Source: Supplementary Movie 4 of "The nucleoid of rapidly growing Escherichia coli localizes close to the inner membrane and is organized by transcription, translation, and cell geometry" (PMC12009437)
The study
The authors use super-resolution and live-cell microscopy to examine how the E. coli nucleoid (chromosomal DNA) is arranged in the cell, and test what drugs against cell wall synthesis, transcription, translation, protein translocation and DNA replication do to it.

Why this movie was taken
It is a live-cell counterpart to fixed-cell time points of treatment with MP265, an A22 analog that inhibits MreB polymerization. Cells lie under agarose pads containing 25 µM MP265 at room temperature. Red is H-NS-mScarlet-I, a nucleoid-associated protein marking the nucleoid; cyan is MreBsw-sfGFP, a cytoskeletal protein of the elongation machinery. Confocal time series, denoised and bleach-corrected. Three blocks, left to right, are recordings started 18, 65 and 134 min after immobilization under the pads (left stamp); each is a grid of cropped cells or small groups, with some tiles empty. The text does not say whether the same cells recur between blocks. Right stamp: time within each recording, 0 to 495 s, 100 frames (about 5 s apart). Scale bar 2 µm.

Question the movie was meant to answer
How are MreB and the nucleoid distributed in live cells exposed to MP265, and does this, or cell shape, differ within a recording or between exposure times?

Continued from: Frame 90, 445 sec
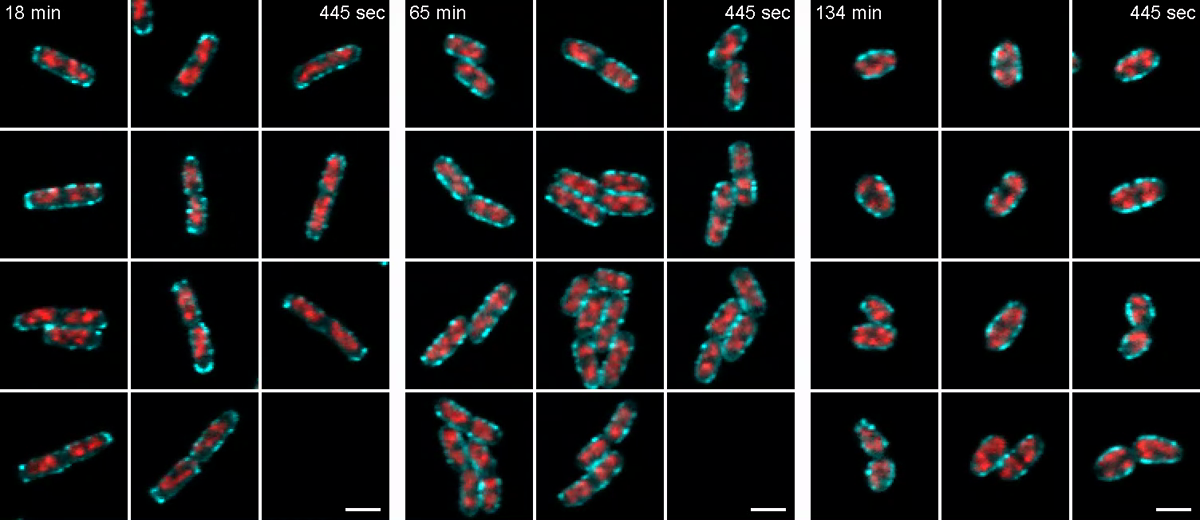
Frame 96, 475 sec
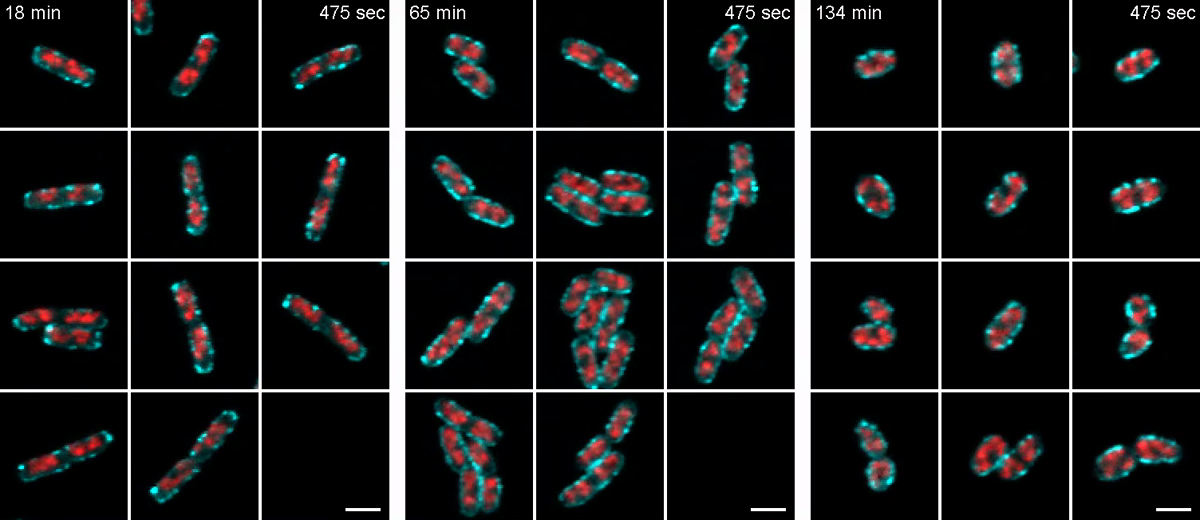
The 18-min poles appear to change abruptly at the end of this interval, but the whole group of rods changes together, so this says little about MreB itself. The curved cap noted before holds until about 470 s and has thinned at 475 s. At the same step, MreB dims at one end of another rod, brightens at an end of two others, and H-NS shifts in several nucleoids; the 65- and 134-min cells show no comparable step. A small change of focal plane would do this in rods lying at slightly different tilts, raising one pole into the section and losing another. The cap's thinning is therefore not evidence that MreB has left that pole.

The nucleoids keep their general layout. H-NS again rings a darker centre in the roundest 134-min ovoid, and the gap is visible at 475 s in one cell of a touching pair, supporting a peripheral arrangement that recurs rather than always showing. The two-lobed ovoid remains notched, and no cell completes division.

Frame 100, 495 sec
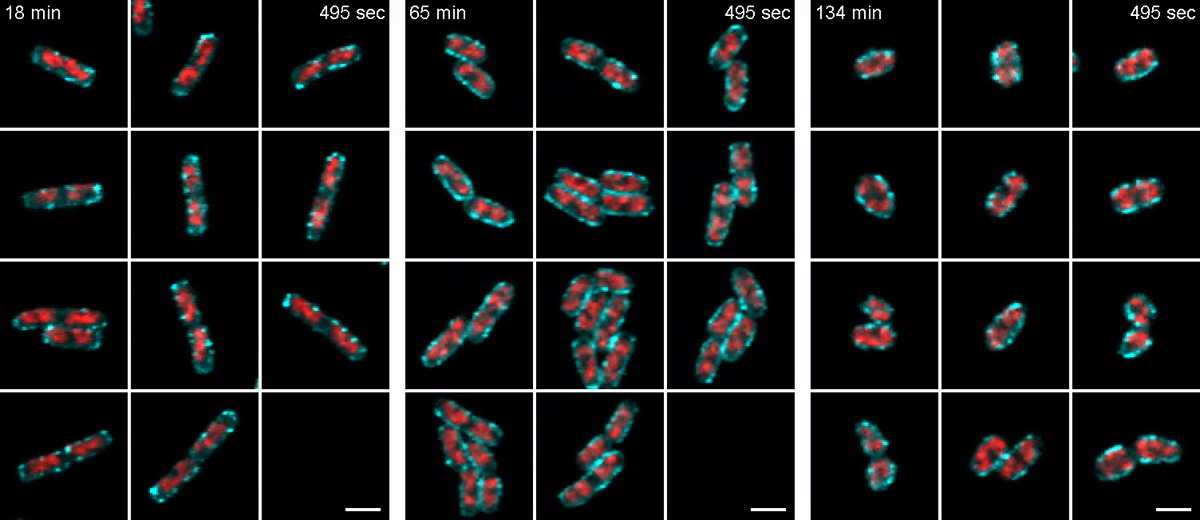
The cells end the recordings somewhat changed in shape, although MreB regrouping is still the fastest thing visible. The single 18-min rods are on average 5-6% longer than at the start, with all ten measured having grown, which would correspond to a length doubling in roughly 100 min at room temperature. The 134-min ovoids show no consistent lengthening, but one has gained a clear one-sided notch between two nucleoid lobes. Two 65-min pairs have hinged and stayed hinged. Growth, constriction and daughter separation therefore all continue under MP265.

In several 18-min rods polar MreB keeps the altered look that followed the common change at 475-480 s, with one formerly bright cap now nearly gone and other poles brighter. In one rod MreB overlaps the H-NS signal most strongly around 485-490 s. Both probably reflect a shift of the optical section, which now catches membrane above or below the DNA, rather than MreB leaving poles or entering the nucleoid.

The dark centre of the roundest 134-min ovoid remains as deep at the end as before. The rod-to-ovoid difference appears only between exposure times, consistent with slow growth and division under impaired elongasome guidance. Without confirmed lineages and a time-matched control, the movie cannot assign it to MP265 alone.

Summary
*E. coli* stays rod-shaped because membrane-bound MreB guides sidewall synthesis, while the divisome builds septa separately. MP265 blocks MreB polymerization. The 18-min cells are still slender rods (single cells 4.3-7.5 µm long, 1.5-1.6 µm wide) with axial, often lobed nucleoids and bright polar MreB. The 65-min cells are shorter and often paired or clustered, and the 134-min cells are mostly short ovoids about 2 µm wide, as expected if division continues while elongation and width control weaken.

Within each 495-s recording, MreB patches regroup over seconds to about a minute, although one cell contact stays enriched from about 310 to 440 s. Nucleoid lobes mostly hold their places. Slower events run underneath. All ten single 18-min rods measured lengthen, by 5-6% on average. One 65-min pair hinges during the first minute; another, nearly straight, buckles within one 5-s step at 175-180 s and stays bent. A four-cell group closes ranks from about 150 s. One 134-min ovoid draws its DNA into two lobes and then becomes notched between them from about 310 s.

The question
The movie answers this partly. MreB stays at the envelope in patches throughout. At 18 min it is about 1.8 times brighter at poles than along the sides; in the 134-min ovoids the ends are dimmer than the sides (about 0.7). In two rods of the study's untreated recording the ratio is about 0.8, so the early caps are probably a drug effect. H-NS remains interior, as axial lobes in rods and more compactly in ovoids, where it sometimes borders a darker centre. Shape differs strongly between exposure times and only slightly within a recording. The untreated recording is not time-matched and lineages are unconfirmed, so the rod-to-ovoid change cannot be assigned to MP265 alone, and the patches cannot be identified as filaments or monomer clusters. A common change in the 18-min cells at 475-480 s is probably a focus shift, not MreB movement.

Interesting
1. Sister cells can part abruptly. The 65-min pair that buckles between two frames suggests sudden failure of a last septal wall link under stored stress, whereas the earlier pair turns gradually. The movement is certain, the cause a guess. Test with wall and FtsZ labels at sub-second intervals, with and without MP265.

2. Growth and constriction continue under the drug. The 18-min rods elongate, and an ovoid gains a lopsided notch beside a divided nucleoid. Confidence is high for elongation and moderate for constriction, since one section could miss a tilt. Test by following FtsZ and outlines in single lineages.

3. H-NS surrounds a darker centre in the roundest 134-min ovoid through nearly the whole recording, filling in briefly around 150-180 s. Membrane-coupled expression may hold DNA outward as cells widen. The pattern is clear, the cause unsure. Test with three-dimensional super-resolution, a ribosome label, and transcription or translocation inhibitors.

4. Polar MreB caps at 18 min may be disassembled MreB bound by the anionic lipids of the pole, which exclude assembled MreB (PMC7719821). Why the ovoids lack them is unknown. Test by photobleaching caps and sidewalls and by altering lipid composition.

